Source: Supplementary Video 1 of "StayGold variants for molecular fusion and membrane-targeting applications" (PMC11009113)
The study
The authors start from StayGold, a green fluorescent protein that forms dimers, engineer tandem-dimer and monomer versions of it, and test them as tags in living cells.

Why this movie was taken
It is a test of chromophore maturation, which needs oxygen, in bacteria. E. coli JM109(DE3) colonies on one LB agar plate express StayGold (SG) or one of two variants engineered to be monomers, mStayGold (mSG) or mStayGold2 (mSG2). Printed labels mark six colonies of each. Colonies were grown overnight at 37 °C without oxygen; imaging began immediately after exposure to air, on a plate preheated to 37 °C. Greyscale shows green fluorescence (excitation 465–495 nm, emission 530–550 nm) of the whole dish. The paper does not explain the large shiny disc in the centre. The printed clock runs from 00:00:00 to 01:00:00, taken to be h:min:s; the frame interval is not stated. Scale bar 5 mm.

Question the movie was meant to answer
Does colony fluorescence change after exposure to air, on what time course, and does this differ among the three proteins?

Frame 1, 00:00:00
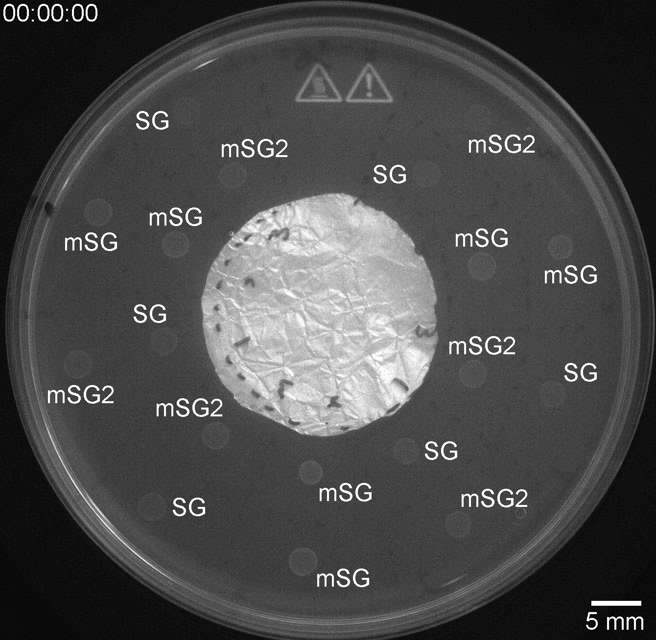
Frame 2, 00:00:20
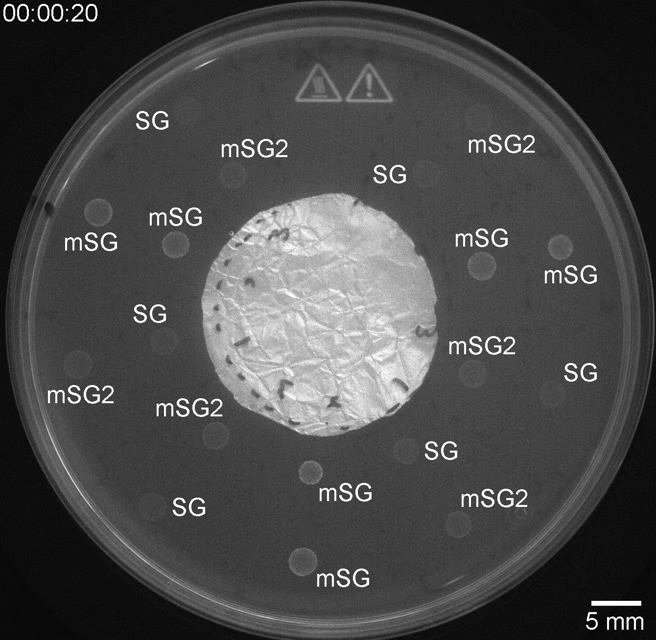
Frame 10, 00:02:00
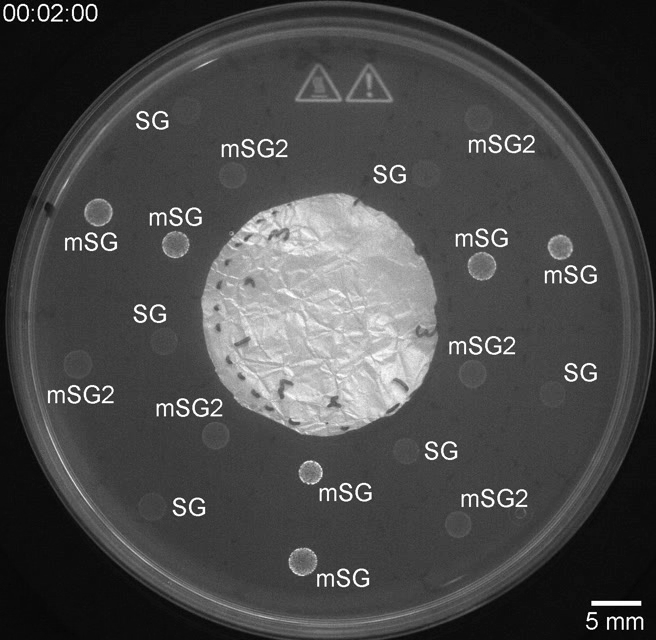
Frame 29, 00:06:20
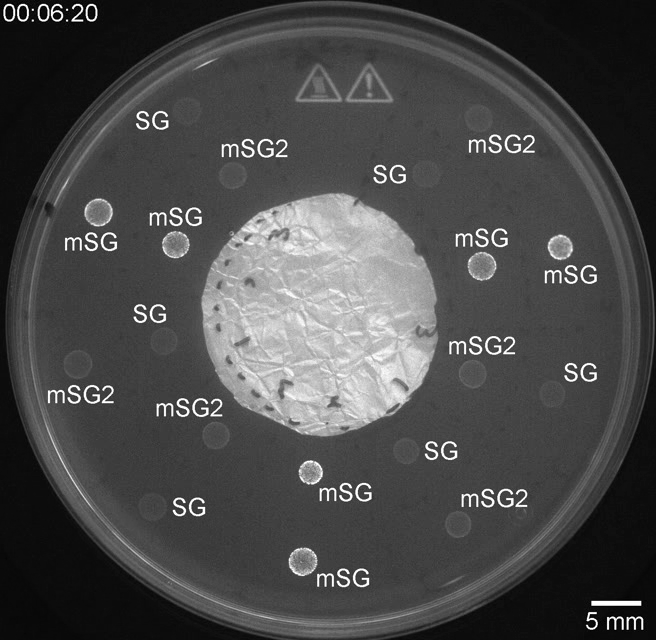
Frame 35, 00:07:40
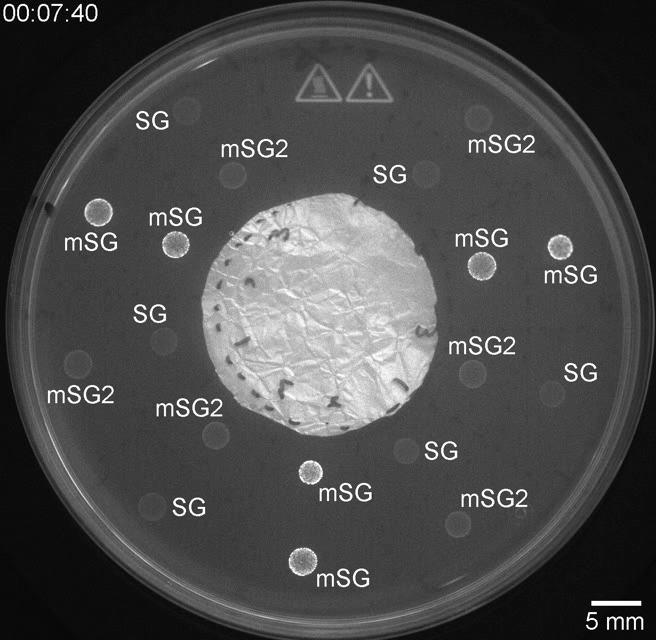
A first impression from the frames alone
StayGold fluorescence rises with a lag and accelerates for tens of minutes after air returns. Seen: StayGold colonies barely change in the first minutes, creep upward, gain faster after about 24 min, overtake mStayGold2 and are still rising at 1 h. Established: one-step oxidation of a stored pool should be fastest at the start. Inference: slow oxidation of stored protein alone does not fit. Possible causes are protein made only after re-aeration that then matures slowly, stored StayGold that still has to fold or cyclise before oxidation, sequential or cooperative maturation of the two dimer subunits, or expression that increases once respiration resumes. If new synthesis dominates, this assay would not give a true maturation half-time for StayGold.

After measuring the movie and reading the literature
StayGold brightens slowly, then faster, after air returns
When bacteria grown without oxygen meet air, colonies making the original StayGold protein light up slowly at first and about three times faster by the end of an hour, a curve that the source paper already plots but does not discuss and whose cause remains untested.

The cause cannot be settled from this movie: no translation block, plateau or expression control exists. What can be settled is the shape of the curve.

Colonies grown without oxygen are exposed to air, and fluorescence then reports chromophore formation. In 6 of 6 StayGold colonies the rise is slow at first and 2.7-3.2 times steeper after 45 min than at 10-20 min. In 6 of 6 mStayGold colonies the late slope instead falls to about half. mStayGold2 has a quick small phase, then a slow rise that speeds up weakly in 6 of 6. So acceleration is not unique to StayGold, though its size is.

Two corrections apply. Foil, agar and colonies share a brightness ripple of about 12 min, so visible steps are instrumental; the curvature survives its removal and a range of display curves. And there is no dead time: StayGold has risen measurably by 5 min. The 24 min mark is when StayGold's level passes mStayGold2; the speed-up starts earlier.

One-step maturation of a stored pool at constant rate is rejected in 6 of 6 colonies and in the authors' figure. The first reader's inference is right that far. Its worry that new synthesis dominates is weaker. mStayGold matures within minutes, so its late slope should track current production, if expression is alike. Every StayGold colony rises faster than every mStayGold colony after 40 min (0.72-0.96 against 0.26-0.42), also with saturated pixels excluded, and synthesis capped at the mStayGold rate fits badly in 6 of 6. StayGold is about ten times dimmer than mStayGold in aerobic colonies, yet reaches nearly 80 % of it 90 min after anaerobic growth. I infer that stored dark protein supplies most of the late rise. But curve shape alone does not decide: synthesis plus maturation, a two-step pool and a climbing rate all fit, and all predict held-out points about equally. If StayGold is simply expressed several-fold more, synthesis remains possible.

The source paper already plots this curve, over 18 colonies and 90 min, in Supplementary Fig. 9b; its text uses it only to show that mStayGold is faster. Another group fitted hypoxically made StayGold in lysate with one exponential, and two-step maturation is established for other proteins. What remains is a modest, testable reading and a caution: a single StayGold half-time should not be drawn from this assay. A translation inhibitor given before air would separate stored from new protein.

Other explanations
1. Steady new synthesis with slow maturation (about 30 %). For: fits 6/6 colonies (rmse 0.30-0.36) and predicts held-out points; maturation half-time about 44 min in the movie and 22 min in the figure. Against: needs 1.7 levels/min of synthesis, 3-5 times mStayGold's late slope (2.7-2.9 times in the figure). Possible if StayGold is simply expressed more; not tested.
2. A rising rate of one-step maturation from plate warming or oxygen supply (about 20 %, counted within the stored-pool reading). For: fits and predicts as well as any; 6/6 mStayGold2 colonies accelerate weakly too. Against: plate preheated; mStayGold core and rim are half-risen by 2.3-3.3 min and StayGold core and rim are synchronous, so a slow oxygen front is unlikely; the fitted time constant runs to its limit (500-1,000 min), implying a rate that climbs throughout.
3. Expression rising as respiration resumes (about 12 %). For: weak late acceleration in mStayGold2. Against: 6/6 mStayGold colonies, the quickest reporter, decelerate.
4. Artefact of lamp or heater ripple, display curve, saturation or compression (about 3 %). The ripple is real but small; curvature survives its removal and gamma 0.5-2.2, and the authors' own plot shows it.

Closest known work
Nearest is the source, PMC11009113 (opened): same data, curve plotted (18 colonies, 3 experiments), not explained.
PMC11392804 (opened): StayGold made under hypoxia, lysed, absorbance followed in air at 24 C, fitted with one exponential; no difference from monomer E138D. Same question; differs in lysate, strain and temperature. Its Supplementary Fig. 8 was not seen, so a lag there is unknown.
PMC12267110 (opened): anaerobic-then-air assay in E. coli separates steps before and after oxidation for mEos variants and EGFP; post-air rise about 10 min for mEos variants. Same logic, other proteins.
PMC8938947 (passages): several proteins need two-step maturation models in yeast; the two rates are hard to separate.
PMC9287174 (passages): StayGold's origin; parent folds poorly in bacteria; HeLa maturation as mNeonGreen.
PMC8188506 (passages): peroxide intermediate after oxidation in Venus.
PMC11852770 could not be opened.
Left as new: only the reading that stored StayGold matures with non-exponential kinetics, so a single half-time should not be drawn from this assay.

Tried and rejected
Repeated frames: decoded from the clock; a first pass counted 188 unique frames, corrected to 181. Ripple: regressed out using foil. Saturation: mStayGold repeated on never-saturated pixels. Gamma: tested. Oxygen front: core and rim synchronous. Rejected by fit: one-step, line, broken line, capped synthesis. Withdrawn after checking: the claim that a two-step pool predicts late points best; all richer models tie. Positive control: the same traces recover the fast decelerating rise of mStayGold (half-time 1.1-1.3 min) and mStayGold2 (0.9-1.1 min) in 6/6 each. Limits: 8-bit compressed video of one plate; figure values read by eye; the movie's StayGold curve is somewhat steeper late than the figure's mean (ratio 0.27 rising to 0.33); no plateau.

